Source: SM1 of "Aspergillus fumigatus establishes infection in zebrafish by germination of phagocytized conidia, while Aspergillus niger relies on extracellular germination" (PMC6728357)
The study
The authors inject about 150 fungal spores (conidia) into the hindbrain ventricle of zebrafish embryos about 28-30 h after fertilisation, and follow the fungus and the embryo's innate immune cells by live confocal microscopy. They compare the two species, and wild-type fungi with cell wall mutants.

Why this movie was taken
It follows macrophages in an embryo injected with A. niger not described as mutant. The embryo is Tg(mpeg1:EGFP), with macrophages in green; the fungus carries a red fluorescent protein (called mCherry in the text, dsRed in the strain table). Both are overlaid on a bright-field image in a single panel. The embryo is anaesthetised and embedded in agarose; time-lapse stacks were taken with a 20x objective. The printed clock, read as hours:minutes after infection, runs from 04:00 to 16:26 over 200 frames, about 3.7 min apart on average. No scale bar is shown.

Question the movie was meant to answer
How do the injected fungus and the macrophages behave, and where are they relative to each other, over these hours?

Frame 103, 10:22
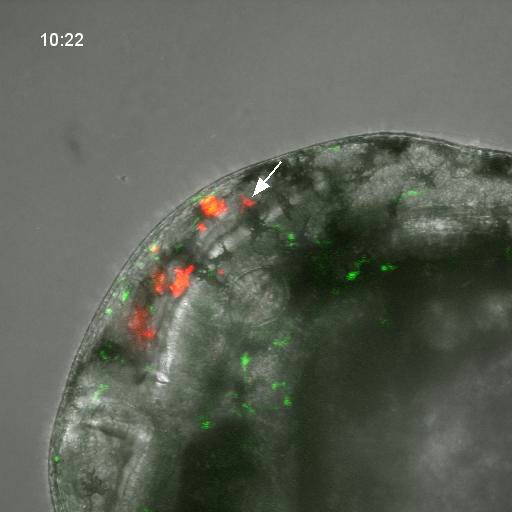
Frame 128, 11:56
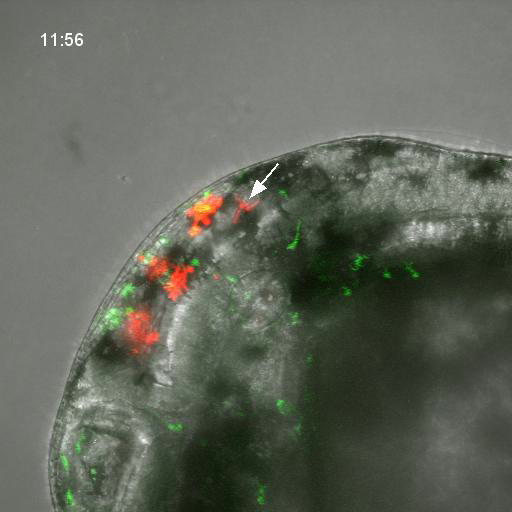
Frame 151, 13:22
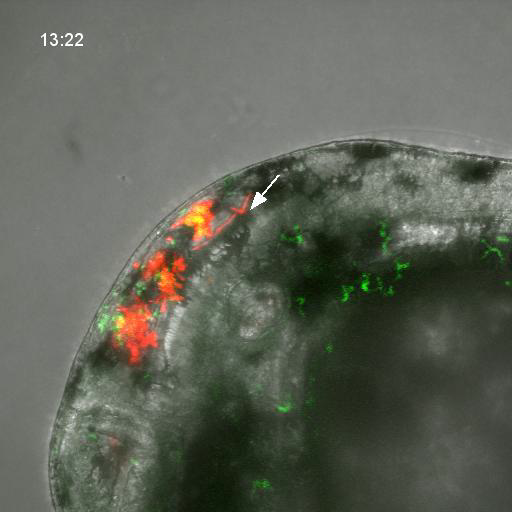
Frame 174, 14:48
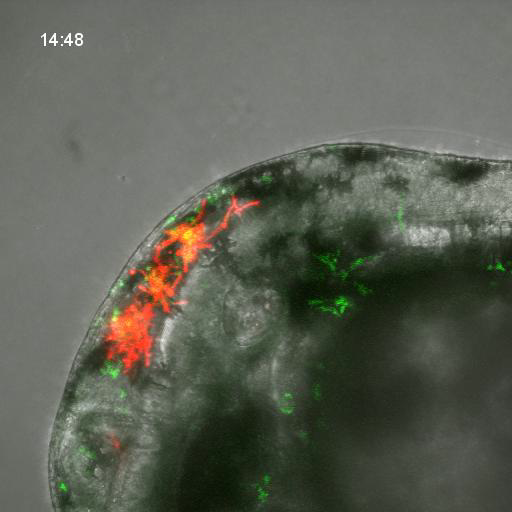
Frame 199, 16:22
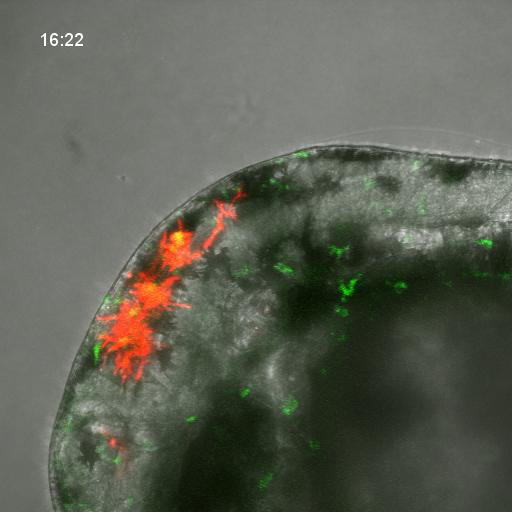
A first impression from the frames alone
A macrophage-carried packet never sprouts while neighbours become hyphae. Seen: after arrival under the skin the packet remains a small round spot to 16:26, even after EGFP neighbours thin out. Nearby colonies become bristly. Established: macrophages can inhibit germination of another Aspergillus species in zebrafish. Inference: earlier uptake may have killed the spores or held them dormant. Persistent fluorescence does not show life.

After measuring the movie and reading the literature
Carried fungal packet stays round while neighbours sprout
One small packet of Aspergillus niger that moved with an immune cell to just under the skin of a zebrafish embryo stayed round for six hours while fungus beside it grew filaments, but one packet cannot show that being carried is what stopped it.

When Aspergillus niger spores are injected into the zebrafish hindbrain, some are taken up by macrophages and others escape and grow filaments. The first reader noticed one small red packet, brought to the dorsal skin by a macrophage, that never sprouted. The deciding tests cannot be made on this movie: it is a flattened overlay with no viability marker, so uptake, life and death are all untested.

The observation itself holds for one packet in one embryo. It can be followed by eye from the ear region, past the middle colony, to its resting place, with green signal on or beside it for most of the way. The automatic tracker failed over part of that journey and two jumps are long, so identity is likely rather than certain. From frame 99 to 198 its mask stayed at 39-64 pixels and no more than about 10 pixels long where it could be isolated. By the same mask the paper's arrowed free spores grew from 8 to 46 pixels long. Green signal around the packet fell strongly after frame 160 but not to zero in every frame. The spot was smaller in the ear, so some early swelling is possible.

Uptake is the leading reason, at about 45%. The authors report that all of more than a hundred A. niger germination events came from spores outside phagocytes. Macrophages inhibit A. fumigatus germination in zebrafish, and their phagolysosomes restrain spores in culture.

Two results speak against a simple version. In SM2 a red spot in the ear hardly moved and stayed round from 04:00 to 18:48 in all 45 sampled frames, with no labelled neutrophil close by. Macrophages are unlabelled there, but a spot with no visible carriage can evidently stay unsprouted too, and both spots were first seen in the ear region. Poor viability or location may be enough. In SM14 a cluster overlapped by macrophage signal sprouts anyway, although overlap is not uptake.

No other movie supplied a clean repeat (0 of 5 opened). A second carried spot in SM1 meets a colony and its fate is lost; SM14 and SM15 cannot be resolved; SM10 is too crowded.

The paper does not describe this packet in its text, the figures I viewed (2, 4, 7) or its movie legends, but its general statement already covers the behaviour. What is left is one packet's history and an open question: whether arrest outlasts the carrier. Scoring many spores by carriage history with a viability reporter would answer it.

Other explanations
1. Non-viable or slow spores irrespective of carriage, about 25%. For: the SM2 immobile spot never sprouts; not every spore in an inoculum need germinate (inference). Against: in SM10, without phagocytes, germination is widespread, though not scored per spore.
2. Site effect, otic lumen or skin tissue against ventricle, about 15%. For: both round spots were first in the otic region. Against: after f105 the packet lies close to growing hyphae.
3. Hidden germ tube in depth, about 5%. For: flattened 20x overlay. Against: no elongation over six hours.
4. Fluorescent debris rather than an intact spore, about 5%. For: in SM14 macrophages carry red material after colonies sprout. Against: this spot is present from about f40, before hyphae.
5. Broken identity, the resting packet not being the carried one, about 5%. For: two long jumps and tracker failure f91-98. Against: one compact spot of similar size along a continuous route by eye.

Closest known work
Nearest: PMC6728357 (source, opened): same movie and the general statement that A. niger germinated only outside phagocytes. Left as new: only the individual history of one packet.
PMC6091969 (opened at passages): macrophages inhibit A. fumigatus germination in zebrafish and protect spores, with live/dead labelling; different species.
PMC10849972 (opened at passages): macrophage phagolysosome restricts swelling and germination of A. fumigatus and Mucor in vitro; different species and system.
PMC4821987 (opened at passages): A. niger conidia in epithelial phagolysosomes remain viable, germination delayed near epithelial cells, and reduced by neutrophils; different host cells.
PMC6746390 (not opened, abstract): conidia pass from neutrophils to macrophages in zebrafish; bears on carriage only.

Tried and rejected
Bleaching or focus loss as the cause of apparent non-growth: not supported, amplitude and width show no steady fall that would hide hyphae, though fitted width is somewhat smaller after f180. Repeated frames: rejected. The first control window missed the arrowed pair through wrong coordinates; corrected in a check. Second carried spot as replicate: fate lost by about f154. SM14/SM15 as replicates: inside and outside cannot be told apart. SM10 as per-spore baseline: too dense. A red patch at about 115,443 appears late and was not interpreted. Sizes are in pixels because the movie has no scale bar.

